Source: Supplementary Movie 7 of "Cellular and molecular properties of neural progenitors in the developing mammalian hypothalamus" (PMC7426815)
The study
The authors look for the neural progenitor cells of the developing mouse and human hypothalamus, using cell labelling, live imaging of cultured brain slices, lineage tracing and single-cell RNA sequencing.

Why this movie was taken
It gives a wide view of the tuberal hypothalamus, including the mantle zone, the tissue outside the ventricular zone that lines the third ventricle. A 300 µm slice (probably mouse, prepared at E12.5; the species is not stated for this movie) was sparsely infected with a GFP adenovirus injected at the third ventricle surface. Infected cells and their processes are green; other cells are unlabelled. Filming began about 24 h after infection on a laser scanning confocal microscope (10x objective, zoom 2), as maximum projections. Single panel; "3V" marks the third ventricle and "Pia" the outer brain surface. White, magenta and yellow arrows or arrowheads mark cells the authors followed; the colour code is not explained. The clock (h:min) runs 00:00 to 35:00 over 106 frames, about 20 min apart. No scale bar.

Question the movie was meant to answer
What do labelled cells in the mantle zone do over time, and do any of them divide?

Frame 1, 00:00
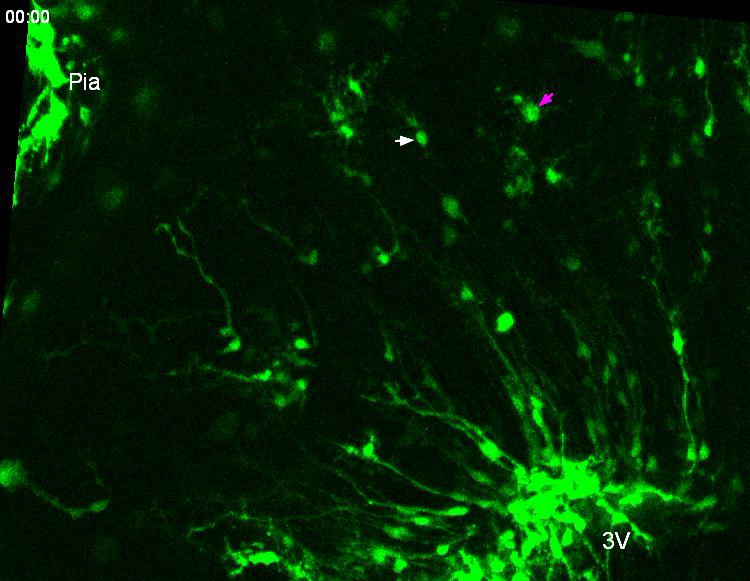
The developing tuberal hypothalamus builds its neurons outward from the third ventricle. Radial glia in the ventricular zone normally divide at the ventricle surface while extending a long basal process toward the pia; their daughters leave for the mantle zone, often along these fibres, and most become neurons. In the neocortex, some progenitors also divide away from the ventricle, either as intermediate progenitors or as outer radial glia. The test here is whether hypothalamic mantle cells do the same or only migrate and differentiate.

About a day after infection, GFP marks cells at several stages of this outward path. The densest labelling sits at the ventricle, where the virus was delivered, and spindle-shaped somata on thin processes fan out from it, as expected of radial glia and young cells migrating along them. Farther out, the mantle holds scattered cells: some compact, some with short branches, others trailing a long process that could be a leading process or an early axon. Many probably came from the ventricular zone, though direct infection is possible, especially for the bright cells at the pia. Both arrowed cells lie deep in the mantle, well away from the ventricle. One bright, smooth, round cell closer in could be preparing to divide, but could equally be dying; a single frame cannot show which, or whether any cell is cycling.

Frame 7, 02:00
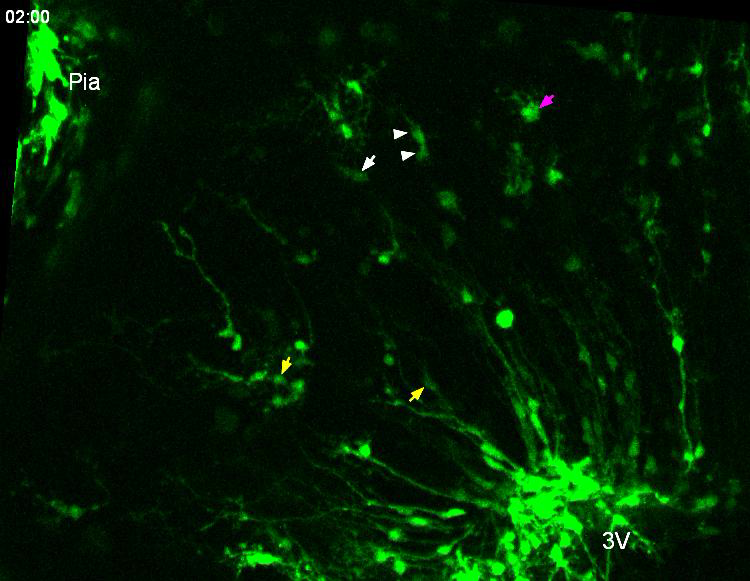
A cell deep in the mantle divides, the first sign here that proliferation is not confined to the ventricular zone. The white-arrowed cell becomes compact and rounded by 01:00; from 01:20 two adjoining bodies occupy its place, drawing slightly apart by 02:00. Rounding followed by a split within about 20 minutes fits mitosis and cytokinesis, although chromosomes are not labelled. With no obvious attachment to the ventricle, the mother is probably a displaced progenitor, but its type and its daughters' fates remain open. The newly arrowed cells have not clearly divided yet.

The bright round cell nearer the ventricle stays spherical for the full two hours, which makes imminent division less likely and arrest or death more plausible. Most other somata barely move, while a neuron-like cell's forked process remodels its tips. Blurred cells near the pia shift or vanish between frames, probably motile cells near the slice surface.

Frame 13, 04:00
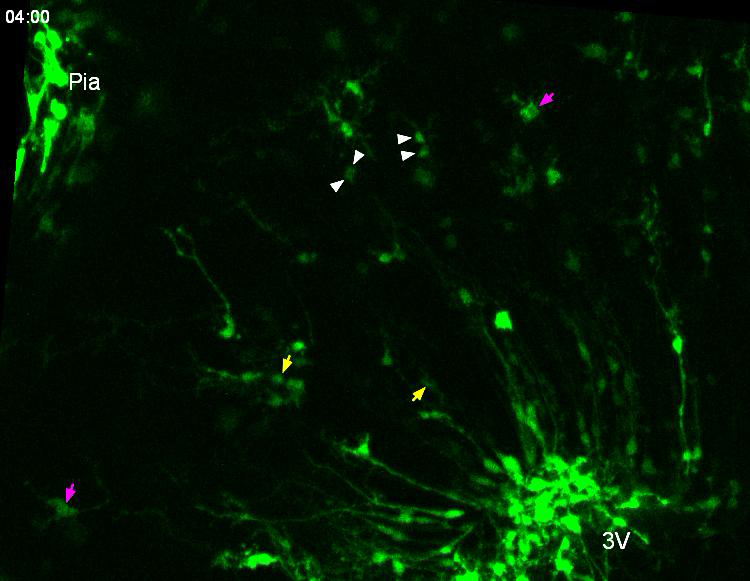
Two more mantle cells appear to divide, so the first division was probably not an isolated event. The remaining white-arrowed cell, low and elongated at 02:00, gathers into a rounder body by 02:20 and is marked as two from 02:40, although it is so dim that the split is less convincing than the first. An unmarked cell between the first daughter pair and the ventricle swells by 02:40, becomes two small bodies by 03:00 and shows a gap by 03:20. That speed fits mitotic rounding and cytokinesis, but it is dim too. Both support a pool of displaced progenitors of unknown identity. The earlier daughters stay side by side.

A neighbouring young cell migrates outward. Its leading process reaches the first daughter pair at 02:20, and its soma follows by about two soma lengths by 03:00, then stops: a burst that fits saltatory nucleokinesis.

Just outside the ventricular zone, another soma slides back toward the ventricle between 03:00 and 04:00, while the outer end of its fibre pair disappears from view and nearby fibres stay visible. This could be a radial glial nucleus moving inward before mitosis.

The magenta- and yellow-arrowed cells have not visibly divided. The bright round cell looks more angular at 04:00 but remains single, so mitosis is still unlikely.

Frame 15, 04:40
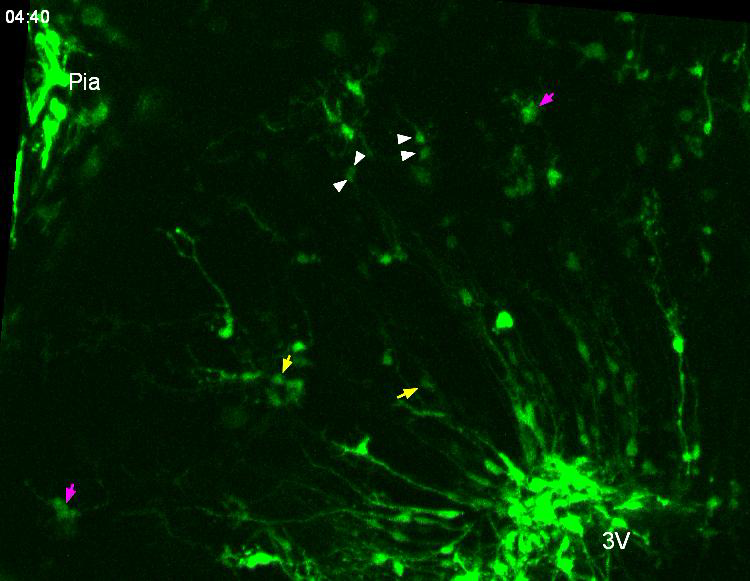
A process just outside the ventricular zone regrows into the mantle after losing its outer end. Its tip is blunt at 04:00, reaches farther by 04:20 and ends in a thin, tapered extension at 04:40, back along the path it occupied at 03:40. This is therefore recovery of an existing process, probably driven by cytoskeletal assembly at the tip, and not a first advance into new ground. A neighbouring fibre stays visible throughout, so a focus change is a less likely cause.

The border cell whose soma slid inward by 04:00 sits rounded against the ventricular zone until 04:20, then points a process outward by 04:40. It is more likely re-extending than starting to leave. Moving inward, rounding with a thinned process and then recovering would fit a radial glial cell dividing near the ventricle, as such cells do in the cortex [PMC6710321], but the dense labelling hides any split, so this is a guess.

The marked presumed daughter pairs stay close together, so neither shows rapid dispersal. The magenta- and yellow-arrowed cells have not visibly divided. The bright round cell remains single and only changes outline, further weakening the case for mitosis. At the pia, a labelled cell appears to stretch along the brain surface, though slice drift could contribute.

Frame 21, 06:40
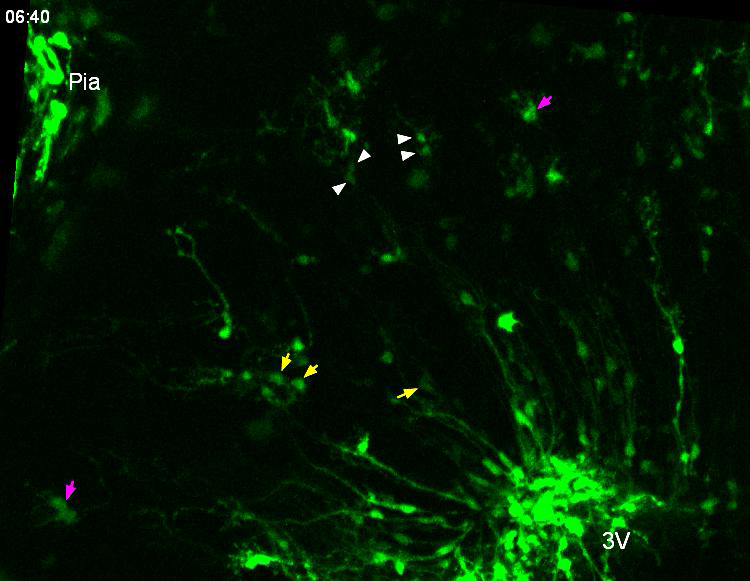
A bright young cell on the lower fibre fan migrates outward, its soma advancing about two soma lengths along its leading process between 04:40 and 06:40. The body moves with the process ahead of it, so this is true displacement and fits nucleokinesis in a young migrating neuron.

The bright round cell just outside the ventricular zone begins to put out protrusions: it is still mostly smooth early in the interval, then bears several short points by 06:40. Death therefore looks less likely than I suggested earlier. The points probably reflect renewed actin-driven spreading, although membrane blebbing cannot be excluded; the cell has not divided.

The authors mark a second yellow-arrowed cell beside the first at 06:20. Several labelled bodies already crowded this spot, and no clear rounding and split precedes the new mark, so these may be two neighbours being followed rather than new daughters. Both white-marked pairs remain close together four to five hours after their apparent divisions, again without rapid dispersal.

The forked neuron-like cell keeps its long process while fine branches show more clearly around its soma, consistent with early neurite remodelling.

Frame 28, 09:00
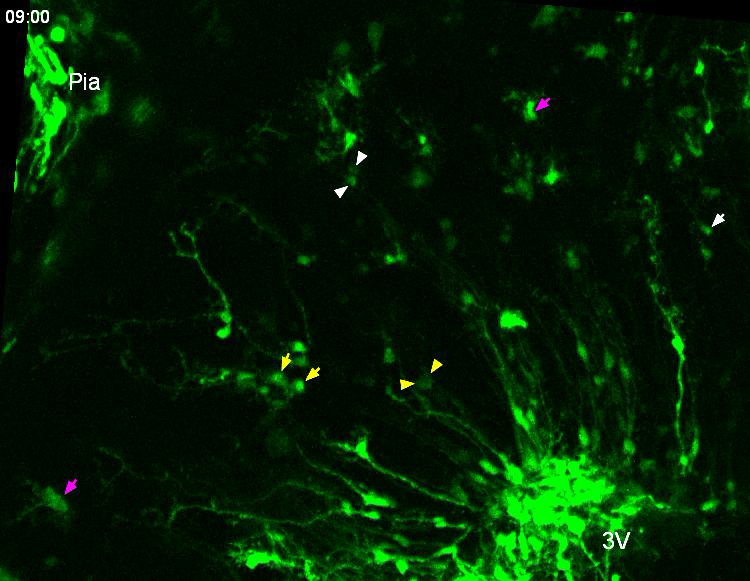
Another mantle cell appears to divide, this time just beyond the outer ends of fibres running from the ventricular zone. The lone yellow-arrowed cell is faint and drawn out with thin extensions until 07:40, gathers into a smooth, round body by 08:00, and is marked as two daughters from 08:20. That sequence fits mitotic rounding, when a cell rebuilds its cortex and pulls in its edges. The split itself is weak evidence, because the dim products still look like one broad, pale body at 09:00. A fibre-attached radial glial progenitor is possible, but the nearby fibres may belong to other cells.

The young cell on the lower fan pauses from about 07:00, then its soma advances again between 08:00 and 09:00. This stop-and-go movement strengthens the case for saltatory migration.

The formerly round bright cell spreads instead of dividing, becoming broader and lopsided by 08:20 with short protrusions reaching sideways across the radial fibres. Continuing shape change favours a living, motile cell over arrest or death. The forked neuron-like cell keeps remodelling its branch tips, consistent with neurite exploration. The authors stop marking the first white pair at 07:00, although both bodies still lie together afterwards. The paired yellow- and magenta-arrowed cells show no clear division.

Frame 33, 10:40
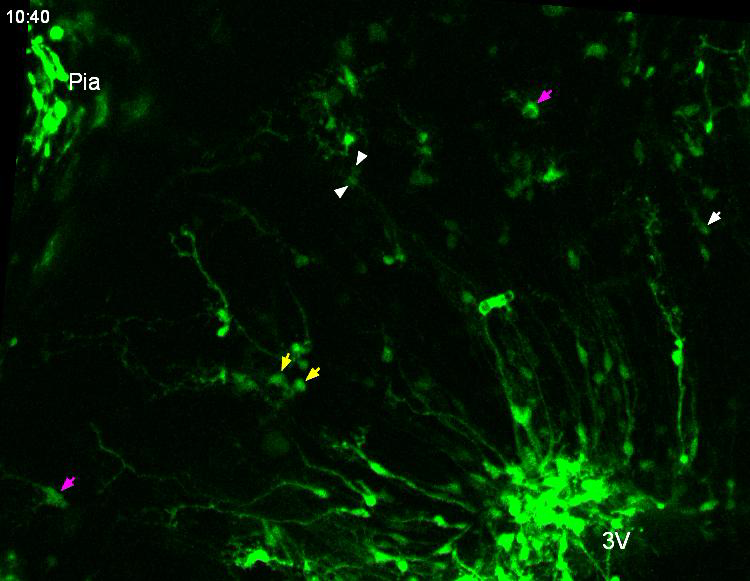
The bright cell just outside the ventricular zone now behaves like an amoeboid cell, perhaps a microglial precursor or macrophage; in mice, microglia enter the tuberal hypothalamus by E11.5 [PMC7201702]. It extends and withdraws arms through 10:00, contracts into a barrel with a dark, ring-edged cavity at one end by 10:20, then lengthens with a cavity at each end by 10:40. Such rings could be phagocytic cups or large vacuoles taking in debris, but no engulfed cargo is visible. Vacuolation under stress is another possibility, and no division is seen.

On the lower fibre fan, a bipolar cell keeps a branched outer tip in the mantle while its soma slides about one soma length back toward the ventricle from 09:20. The body keeps its bulk as it moves, so this is a shift of the soma inside a process that stays put. It could be a radial glial nucleus moving inward. The young cell below it stops migrating by 09:20.

Neither magenta-marked cell enters mitosis. The one far out in the mantle stays angular and keeps its long processes, and the other loses its elongated outline without swelling. The authors stop marking the yellow daughter pair from 10:00, and the pale remnant never resolves into two, so that division stays uncertain.

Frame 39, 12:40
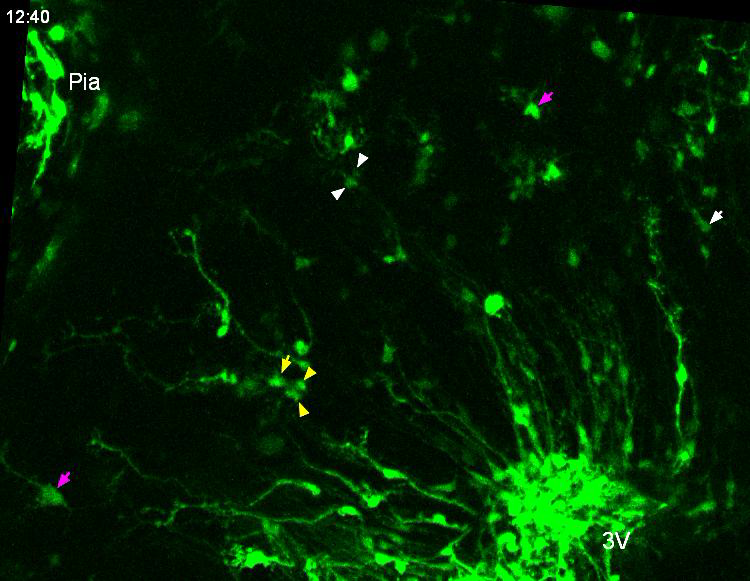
Another mantle cell appears to divide, and this time the rounded mother is visible just before the split. One of the two neighbouring yellow-arrowed cells is a small body among its neighbours until 11:40, swells into a broad, smooth, round body by 12:00, and is replaced by two small adjoining bodies at 12:20, still side by side at 12:40. Rounding and splitting within about 40 minutes fits mitosis and cytokinesis, although crowding leaves some doubt about which bodies are the daughters. Its yellow-arrowed partner stays single. This mother has no obvious ventricular attachment, so a displaced progenitor again seems likely.

The bright amoeboid cell keeps reshaping its arms, with a cavity at one end still visible at 12:00, then pulls in to a near-sphere by 12:40. This could be temporary retraction or mitotic rounding; its long earlier spherical phase without division favours retraction.

The bipolar cell on the fibre fan ends its inward slide by 12:40, about one and a half soma lengths from where it began. It is still spindle-shaped between its branched outer tip and a fibre running toward the ventricle, so the shift did not lead straight to mitosis. Both magenta-arrowed cells stay single.

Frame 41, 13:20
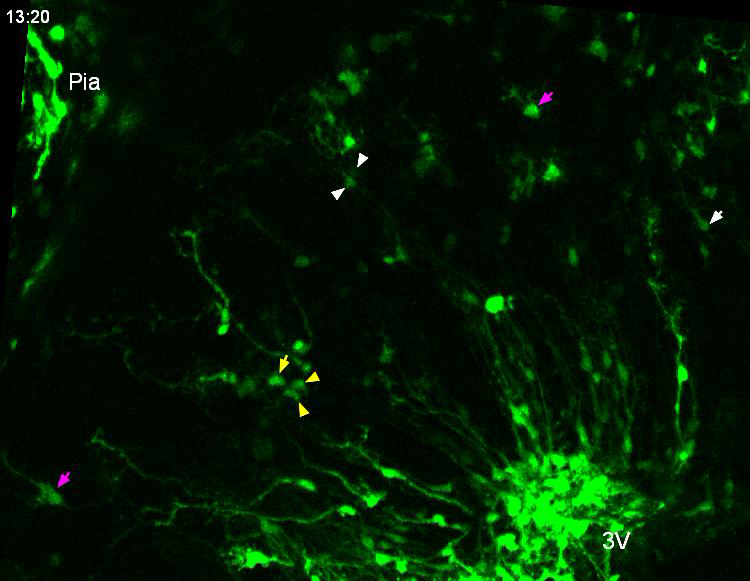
The bright amoeboid cell starts probing again, so its near-spherical shape at 12:40 was a brief retraction and not mitotic rounding. It becomes angular, with short points, by 13:00, then at 13:20 has a compact body with a small forked or cup-like arm on one side. Extending and withdrawing arms within 20 minutes points to fast actin turnover, as in a motile phagocyte such as a microglial precursor, though the arm holds no visible cargo and the cell's identity is still a guess.

The two newest yellow-marked daughters remain separate, adjoining bodies an hour after the apparent split. Their persistence supports a completed division over a passing shape change, and like the earlier pairs they do not disperse quickly. Their yellow-arrowed neighbour and both magenta-arrowed cells stay single, and the remaining white-arrowed cell does not round up. The fibre array and forked neuron-like cell hold their layout; thinner fibres look fainter, more likely from signal or focus than from retraction.

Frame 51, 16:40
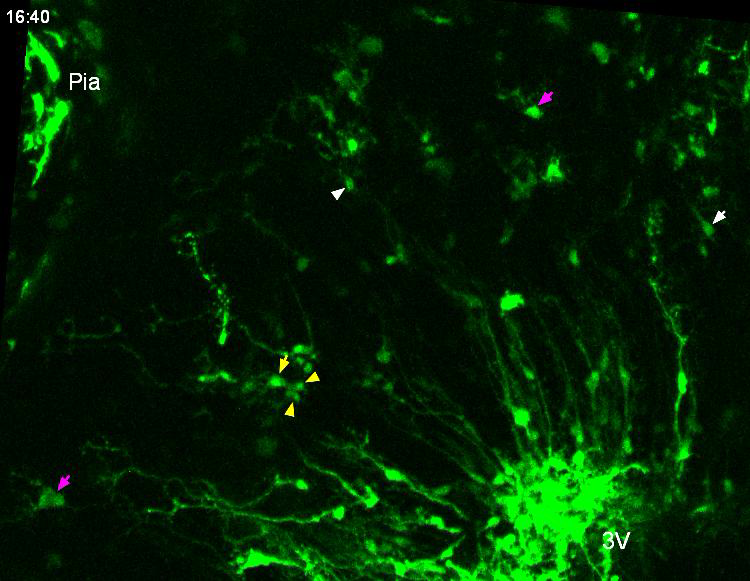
The forked neuron-like cell in the mantle is probably degenerating. Its process is smooth and continuous at 13:20, becomes beaded by 15:40, and by 16:40 is a row of separate bright swellings leading to a narrowed, rod-like soma. Nearby fibres stay continuous, so weak signal is an unlikely cause. In other neurons, such beading accompanies cytoskeletal breakdown, often with calcium overload; slice or viral stress could be the trigger. Some of the tip changes I read as exploration may therefore have been early damage.

The second white-marked daughter pair is no longer followed as two: only the ventricle-side daughter keeps its mark from about 13:40, while its sister has grown very faint, so the sister's fate is unclear. The newest yellow pair stays together, while the lower daughter shifts slightly.

On the fibre fan, a cell near the ventricular zone rounds up by 14:00 but has not divided by 16:40, arguing against normal mitosis. The amoeboid cell keeps switching its arms' direction while its body barely advances, suggesting local surveillance.

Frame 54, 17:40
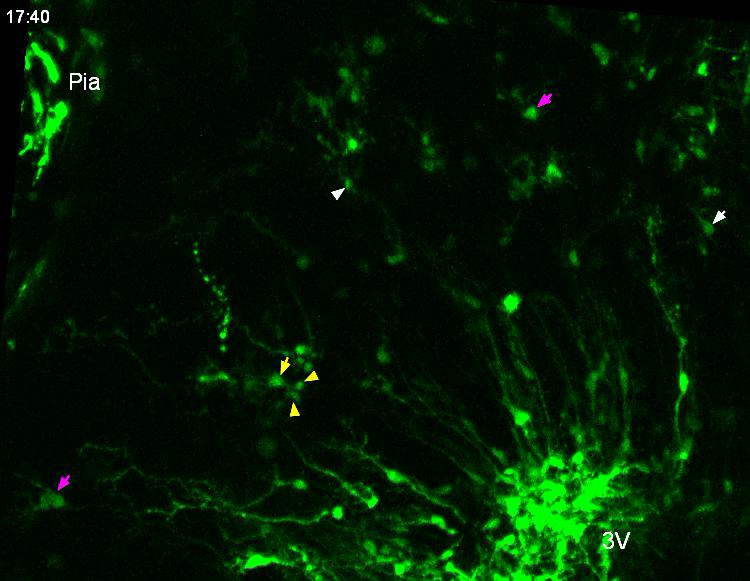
The forked neuron-like cell completes its collapse, which strengthens the case for degeneration over reversible beading. Its rod-like soma is still solid at 16:40, breaks into beads by 17:20 and is a line of separate dots by 17:40, while the branched far end of the process disappears. Loss of the soma along with the process suggests death of the whole cell, with its membrane and cytoskeleton breaking into GFP-containing fragments. The trigger is unknown, and no labelled phagocyte reaches the debris. The fragments stay in line, so little has cleared them yet.

The amoeboid cell pulls in its lopsided body, becoming angular by 17:20 and compact with only fine points by 17:40, another retraction phase in its cycle of probing.

The rounded cell on the fibre fan remains single, again arguing against ordinary mitosis. The two newest yellow-marked daughters stay close together more than five hours after their apparent split, and no new division is visible.

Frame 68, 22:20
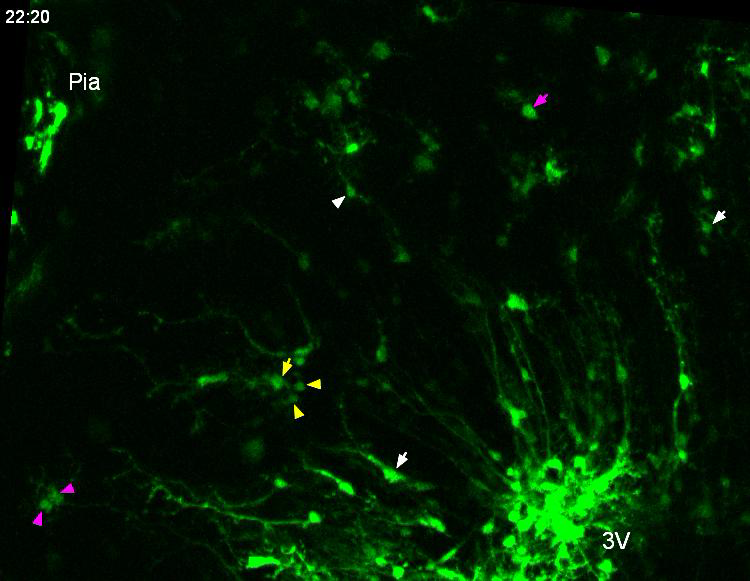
A magenta-marked cell far out in the mantle, well beyond the ventricular zone, now appears to divide. It is irregular with short extensions at 17:40, gathers in by 20:40 to a smooth sphere at 21:00, lengthens at 21:20 and is two adjoining bodies by 21:40. This fits mitotic rounding and cytokinesis. By 22:20 the pair looks ragged, perhaps because the daughters are respreading. With no visible ventricular attachment, this is further evidence for dividing progenitors displaced into the mantle.

On the lower fibre fan, the young cell that had been parked since 09:20 stays put until 21:20, then its soma jumps more than one soma length outward along its leading process by 22:00. Long rests between bursts fit saltatory nucleokinesis, in which cytoskeletal motors pull the nucleus forward; beads behind it may be a breaking trailing process.

Its newly white-arrowed neighbour is the bipolar cell whose soma slid inward earlier. Its ventricle-directed process is long at 20:00, shortens from 20:20 and can no longer be followed by 21:40, while the pia-directed one stays. It may be letting go of the ventricular side, as cortical basal radial glia do when they lose the apical process [PMC5457141]. It remains single.

The dead neuron's fragments dwindle to two dots by 19:20 and are gone by 20:20. The labelled amoeboid cell keeps probing far away, so unlabelled phagocytes or GFP loss probably explains their disappearance.

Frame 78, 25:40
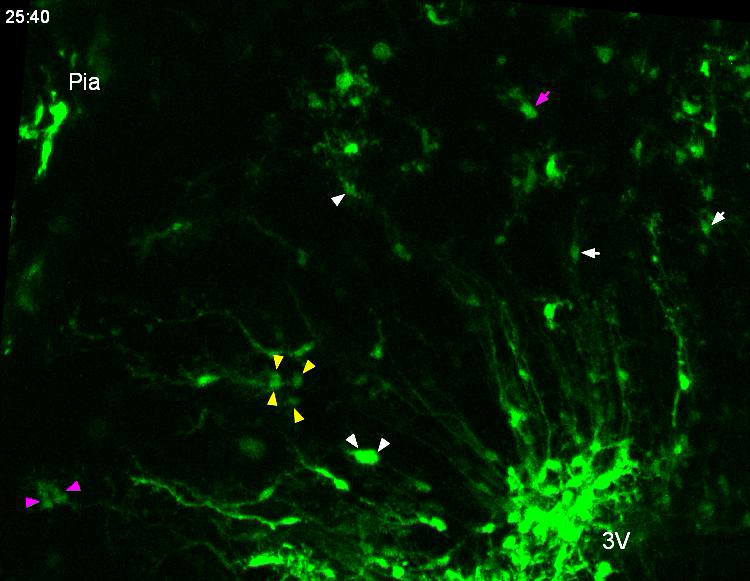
A bright cell on the lower fibre fan enters division in the mantle, giving the clearest sign yet that a progenitor with a radial process can do so away from the ventricle. The white-arrowed cell, which has already lost its visible ventricle-directed process, keeps a pia-directed one until 24:00. Its soma then moves about one soma length outward along it between 24:20 and 25:20, fastest between 24:40 and 25:00, undoing most of its slide inward many hours before. By 25:40 the authors mark two daughters, although the cell still looks like one broad, bright body. In cortical outer radial glia, myosin II and ROCK support a similar jump just before cytokinesis (mitotic somal translocation) [PMC6710321], so this cell probably resembles them. The process is hardly visible at 25:40; it may be thinned or retracted.

The yellow-arrowed cell is broad and rounded at 24:00 and marked as two from 24:40, but its dim products are hard to separate.

The amoeboid cell crosses the fibres sideways between 23:20 and 24:40, so my picture of purely local surveillance was too narrow. A neuron-like cell on the lowest fibres moves outward by 25:40, consistent with saltatory migration.

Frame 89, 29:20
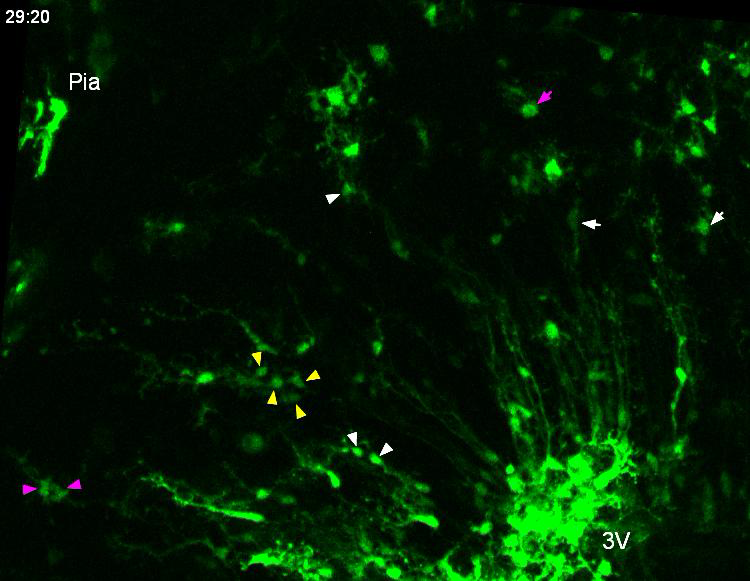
The bright progenitor completes its division: its broad body narrows into two adjoining cells by 27:20, and a clear gap separates them by 28:00. This confirms that the rounding at 25:40 led to cytokinesis. Each daughter is smaller than the rounded mother and they move slightly apart, an early separation that most earlier pairs did not show. A thin fibre reaches the ventricle-side daughter, but it could be the leading process of a neighbour, so inheritance of a radial process is unproven.

The latest yellow division also becomes convincing: its single broad body resolves into two from 26:20, clearly apart by 27:00. One of these daughters edges toward the pia from 27:20 while its sister holds position, perhaps beginning to migrate.

The white-arrowed cell just beyond the main fibre fan moves its soma outward, slowly until 28:00 and then faster, leaving a thin process toward the ventricle. This could be mitotic somal translocation or ordinary migration; it is still single at 29:20. The neuron-like cell on the lowest fibres keeps advancing outward, by more than one soma length.

The magenta-arrowed cell looks rounder at 29:20, possibly before mitosis. The amoeboid cell keeps withdrawing and extending short arms while drifting about one cell length toward the ventricle.

